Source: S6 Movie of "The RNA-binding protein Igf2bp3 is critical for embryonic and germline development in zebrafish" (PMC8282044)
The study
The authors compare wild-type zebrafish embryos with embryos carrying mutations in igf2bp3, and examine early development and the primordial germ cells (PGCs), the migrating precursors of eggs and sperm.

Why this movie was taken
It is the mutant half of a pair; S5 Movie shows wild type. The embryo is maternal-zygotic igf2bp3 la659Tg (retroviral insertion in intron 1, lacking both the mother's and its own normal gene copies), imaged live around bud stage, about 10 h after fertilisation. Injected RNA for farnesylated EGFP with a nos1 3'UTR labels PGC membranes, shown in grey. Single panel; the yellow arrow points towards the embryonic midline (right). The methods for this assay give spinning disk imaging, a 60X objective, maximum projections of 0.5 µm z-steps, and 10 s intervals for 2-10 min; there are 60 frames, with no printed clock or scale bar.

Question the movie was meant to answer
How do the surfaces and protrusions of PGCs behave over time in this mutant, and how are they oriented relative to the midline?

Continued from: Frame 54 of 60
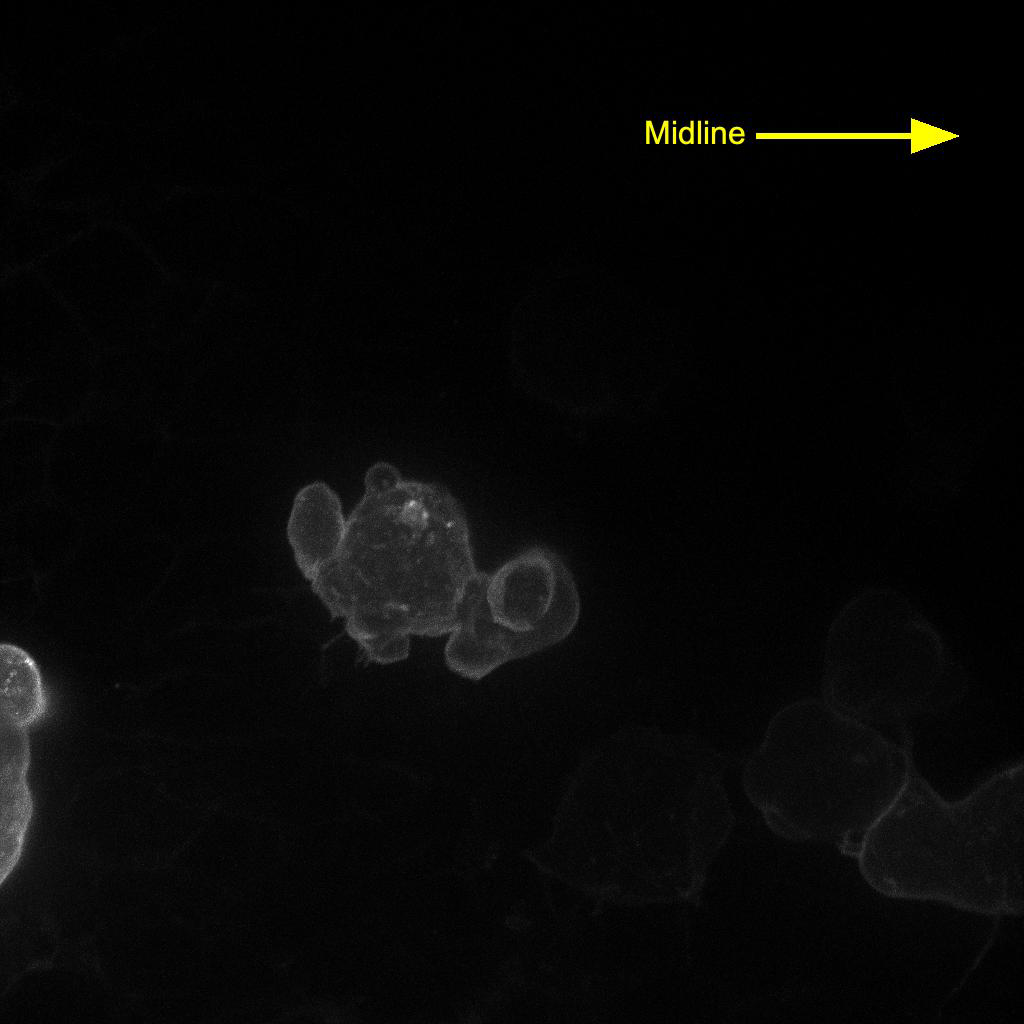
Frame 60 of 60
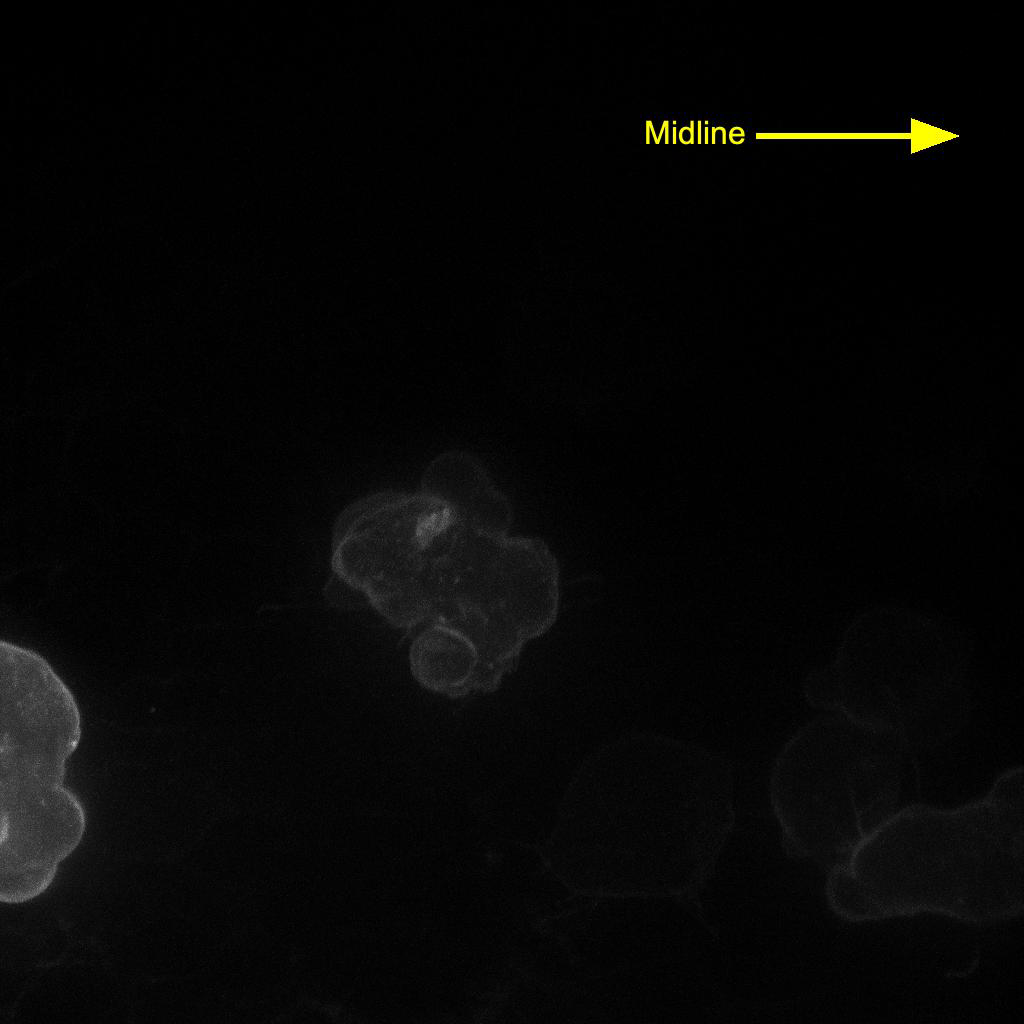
The PGC ends the movie still blebbing, but pulls its midline lobe back into the body rather than being led forward by it. Over six intervals (about 60 s at 10 s each), the lobe splits into rounded blebs, wrinkles and broadens onto the body. The narrow neck disappears and the cytoplasm looks continuous, further supporting one cell. The rear bleb crumples to spiky folds, a smooth bleb inflates nearby within one interval and broadens, and others form on both flanks.

The leading edge ends a little behind where it was. The internal membranes first move toward the midline, somewhat farther than the neighbours that can still be followed, then stop. Tissue drift explains part of that shift; cytoplasm refilling the merged lobe could explain the rest, but dimming makes this uncertain.

The probable second PGC alternates large blebs between two sites on its midline-facing side; its hidden rear prevents a polarity call.

Bleb inflation and retraction therefore work in this mutant PGC, but its directional bias is unstable. Altered cue sensing, cortical control or adhesion could each explain that, and so could the apolar phases that wild-type PGCs also pass through (PMC8260996). Attributing it to Igf2bp3 loss requires more cells of both genotypes.

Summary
A PGC protrudes when actomyosin pressure pushes membrane off weakened cortex; cytosol fills the bleb, and new cortex then contracts it. Times assume 10 s frames, about 10 min in total. This mutant PGC starts with blebs on several faces and a lobe toward the midline. By about 2.7 min (frame 17) it has flank, rear and midline-side blebs. At 5 min (frame 31) large blebs inflate at opposite ends; the long midline-side one soon collapses, but new blebs hold most of the ground. At about 6.5 min (frames 39 to 41) blebs ring nearly the whole body and the advance stalls. By the end (frame 60) the midline lobe has merged back into the body while flank blebs continue.

Individual extensions mostly fail, yet over the whole movie the body moves slightly more than its own width toward the midline. By frame 46 it has gone roughly twice as far as the packed cells behind it and at least three times as far as the best-tracked loose cells. The packed cells move midlineward throughout, so tissue movement contributes but does not account for all of it.

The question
The movie answers it partly. This mutant PGC's surface keeps blebbing, remodelling within one to a few frames, with filopodia or retraction fibres pointing in several directions. Blebs form toward the midline, away from it and sideways (frames 17, 31 and 40). Orientation is not random: the midline-facing side carries the largest protruding area in about half to four-fifths of frames, depending on where the body edge is drawn. That bias is strong in the first third and weaker in the last, and rear and flank blebs recur. In the paired wild-type movie, three connected PGCs carry mostly smaller blebs, including some at the rear, and the most advanced cell keeps a filopodium pointed toward the midline through much of the movie. The contrast fits looser control of protrusions in the mutant. But wild-type PGCs also alternate polar and apolar phases (PMC8260996), and one fully visible mutant cell cannot show that losing Igf2bp3 is the cause.

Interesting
1. The PGC gains ground without a stable front. Wild-type PGCs protruding on all sides do not migrate (PMC8260996), so this cell may switch between brief polar and apolar states, with tissue movement adding to its path. I am fairly sure of the displacement and unsure of the cause. Tracking blebs and PGC nuclei against labelled somatic nuclei, in mutants and wild type, would separate these.

2. The bright internal membranes, a loose cluster at first, tighten into a compact patch around frame 33 and lie toward one flank rather than clearly behind the midline-side lobe. In polarised wild-type PGCs the Golgi and microtubule-organising centre sit at the rear (PMC8260996), so if the patch is Golgi, its place fits weak front-rear polarity. I am fairly sure of the position and unsure of the identity; uneven dimming may hide smaller spots late on. Golgi, Rab11 and centrosome markers would test it.

3. Two dim, probably somatic cells carry filopodial tufts on the same side, pointing at right angles to the direction of the midline, so roughly along the body axis (frames 17 and 31). They may share a polarity or trail retraction fibres. I am moderately sure of the pattern, but two cells are few. Mosaic membrane and actin labelling with tracking, in both genotypes, would test it.

